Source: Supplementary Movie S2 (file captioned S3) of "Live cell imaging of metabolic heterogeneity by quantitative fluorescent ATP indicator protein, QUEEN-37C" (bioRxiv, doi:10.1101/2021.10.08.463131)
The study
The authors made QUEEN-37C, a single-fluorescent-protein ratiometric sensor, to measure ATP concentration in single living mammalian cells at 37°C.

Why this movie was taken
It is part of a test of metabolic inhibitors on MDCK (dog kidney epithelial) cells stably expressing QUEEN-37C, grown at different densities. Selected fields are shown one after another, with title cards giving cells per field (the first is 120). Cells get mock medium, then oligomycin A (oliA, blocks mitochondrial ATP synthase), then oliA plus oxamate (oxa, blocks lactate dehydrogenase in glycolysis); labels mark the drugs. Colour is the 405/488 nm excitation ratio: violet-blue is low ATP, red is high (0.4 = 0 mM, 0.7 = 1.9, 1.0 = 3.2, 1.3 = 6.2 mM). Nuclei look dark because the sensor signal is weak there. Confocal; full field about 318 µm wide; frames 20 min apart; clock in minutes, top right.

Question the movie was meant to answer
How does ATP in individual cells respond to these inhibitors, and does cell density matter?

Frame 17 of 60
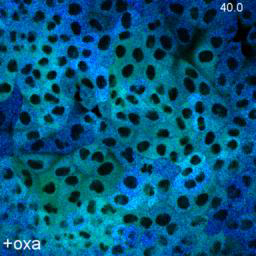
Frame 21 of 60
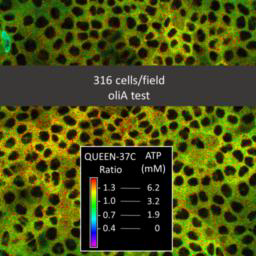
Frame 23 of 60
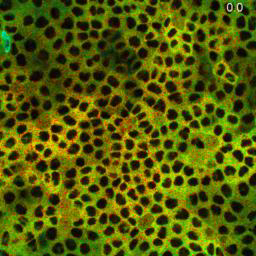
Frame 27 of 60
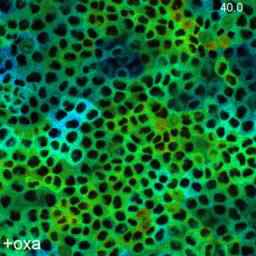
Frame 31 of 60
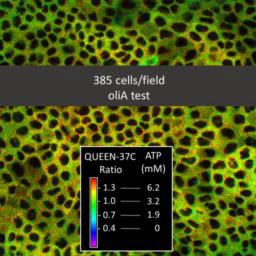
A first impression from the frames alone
Crowding may switch patches of cells to oxamate tolerance, rather than shifting every cell gradually. Frames show: under oxamate the intermediate densities are mosaics. Depleted clusters near 0.6-0.75, close to the 120-cell average, lie beside cells near 1.0-1.15, close to the 608-cell level. The 608-cell field has no depleted clusters. Inference: the rise in field average with density could be a growing share of tolerant patches, as expected from a cooperative or heritable metabolic switch. A graded response of every cell would look different. Patchiness that peaks at intermediate density and vanishes at the top is not explained by the background, and local packing explains little of it.

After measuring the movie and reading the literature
Crowded cells mostly show intermediate, not switched, ATP
When kidney cells at medium crowding are given the drug oxamate, neighbours lose similar amounts of ATP and form patches, but in this movie 769 of 1163 such cells sit between the levels of the sparsest and the most crowded fields instead of splitting into sensitive and tolerant types, and the patches and the trend with crowding are already in the paper.

Oxamate blocks lactate dehydrogenase, so a cell that keeps its ATP under oxamate must reoxidise NADH another way, mainly through mitochondria. The first reader saw patches at medium density and proposed that crowding flips patches from a sensitive to a tolerant state.

What cannot be tested comes first: one selected field per density, one oxamate image per field, no field given each drug alone, no lineage marks. Cause and heritability are therefore untested.

The patches are real. I recovered ratios from the colour bar and measured 172-583 cells per field. Mock images are nearly flat; under oxamate the structured spread at 316, 385 and 476 cells rises about 2.5-fold and is close to mock again at 608. Neighbours resemble each other far beyond shuffled cells, and local packing explains only part.

A switch between the sparse and the crowded level is not supported. At these three densities 769 of 1163 cells lie between the 120- and 608-cell distributions. A synthetic mixture of the end fields is plainly detected as bimodal; the real fields are not like it. In Movie S1's 382-cell field, 29% of 362 tracked cells still look tolerant in the first oxamate image, none do later, and the settled distribution has a single peak. Part of a snapshot mosaic can thus be unequal speed of depletion.

Some results cut against a purely graded account. A shared-spread graded model matches the intermediate fields when fitted to all fields, but fitted only to the non-mosaic ones it predicts SDs near 0.06 where 0.10-0.115 is observed. Two closer states, 0.76 and 1.02, would give spreads not far from those seen. The 385-cell field has a genuine high-ATP island and upper shoulder. I therefore hold a sliding continuum at about 65%, with distinct islands or closer states at about 25%.

Movie S2 adds the other arm: at 611 cells, 58% hold ATP under oligomycin, while 571 of 583 hold it under oxamate at 608. These are different dishes, but this suggests that many crowded cells can use either pathway. Adding oxamate then collapses them, so the drug enters dense sheets.

The paper already shows all the visible parts: density-dependent switching and islands in the text, with daughter cells or junctional signalling offered as causes, sliding medians and collapsing spread in Fig. 4F, and in Fig. 5E by eye the same field as frame 37. Supplementary Figs S3-S4 could not be displayed. Crowding effects and heritable metabolic state are known in breast cancer cells (PMC7900713).

Verdict: patches confirmed and published; the proposed switch is not supported.

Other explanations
A. Cooperative or heritable switch between the 120-cell and 608-cell levels (about 5%). For: islands. Against: 769 of 1163 cells are between the levels, and predicted spread is twice that seen. Heritability is untested.

B. Continuum plus a minority of distinct islands, or a switch between two closer levels (about 25%). For: the 385-cell island (Fig. 5E-F), upper shoulders at 385 and 476, the 4-nucleus depleted block in Movie S1, and the spread calculation with states at 0.76/1.02. Against: the settled Movie S1 field has one peak and no high island.

C. Snapshot timing: cells deplete at different speeds and one image catches them midway. Shown to contribute in Movie S1; cannot be sized here, one oxamate image per field.

D. Poor oxamate entry into dense sheets (low). Against: in the 611-cell oliA field, 58% of 590 cells hold >=1.0 under oliA, and adding oxamate collapses ATP by the next image. Partial entry is not excluded.

E. Display, focus, noise or pH artefact (low). Mock images are flat, and oxamate ratio tracks brightness weakly with mixed sign (-0.22 to 0.32). Authors report pH above 7.0 after a single drug. Colour-map steps do create false narrow histogram peaks.

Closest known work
Nearest: source preprint 10.1101/2021.10.08.463131 (opened): same cells, drug, density trend and islands, same field shown. Left over: only the explicit test of the switch, which came out against it.
PMC7900713 (opened, passages): single-cell glucose sensor in breast cancer lines; high density lowers glucose via cofilin, and metabolic state is heritable through mitosis. Differs: glucose not ATP, cancer lines, no oxamate mosaic.
PMC11310444 (opened, passages): contact-inhibited fibroblasts lower glycolysis and raise respiration, similar trends in epithelial cells. Differs: bulk measurements in passages read.
PMC12571905 (opened, passages): in crowded MDCKII sheets low-ATP cells are selected for extrusion, checked with a Queen37 sensor. Differs: single extruding cells, not drug-tolerant patches.
PMC4185378 (abstract only): original QUEEN sensor in bacteria.

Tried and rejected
Silverman's unimodality test: gave p 0.03 at 385 and 476 (against my reading), but also 0.03 in the 385-cell mock and 0.00 in the 608-cell mock, a colour-map comb effect, so not used. Two-Gaussian BIC: prefers two components even at 197 and 608, so judged against the 50/50 control. Fixed-endpoint mixtures: rejected by the fit. Shared-spread graded model as decisive proof: withdrawn, because fitted to the non-mosaic fields alone it under-predicts the mosaics. Spread in mM ATP: not the main measure because noise stretches at high ATP (0.55 mM in 608-cell mock, 0.60 under oxamate). Per-cell oxamate/mock ratio, the reader's own check: SD 0.028/0.085/0.089/0.093/0.047 at 197/316/385/476/608, same pattern; only its spread was tested, not its modality. Complementary drug sensitivity in one field: cannot be run.

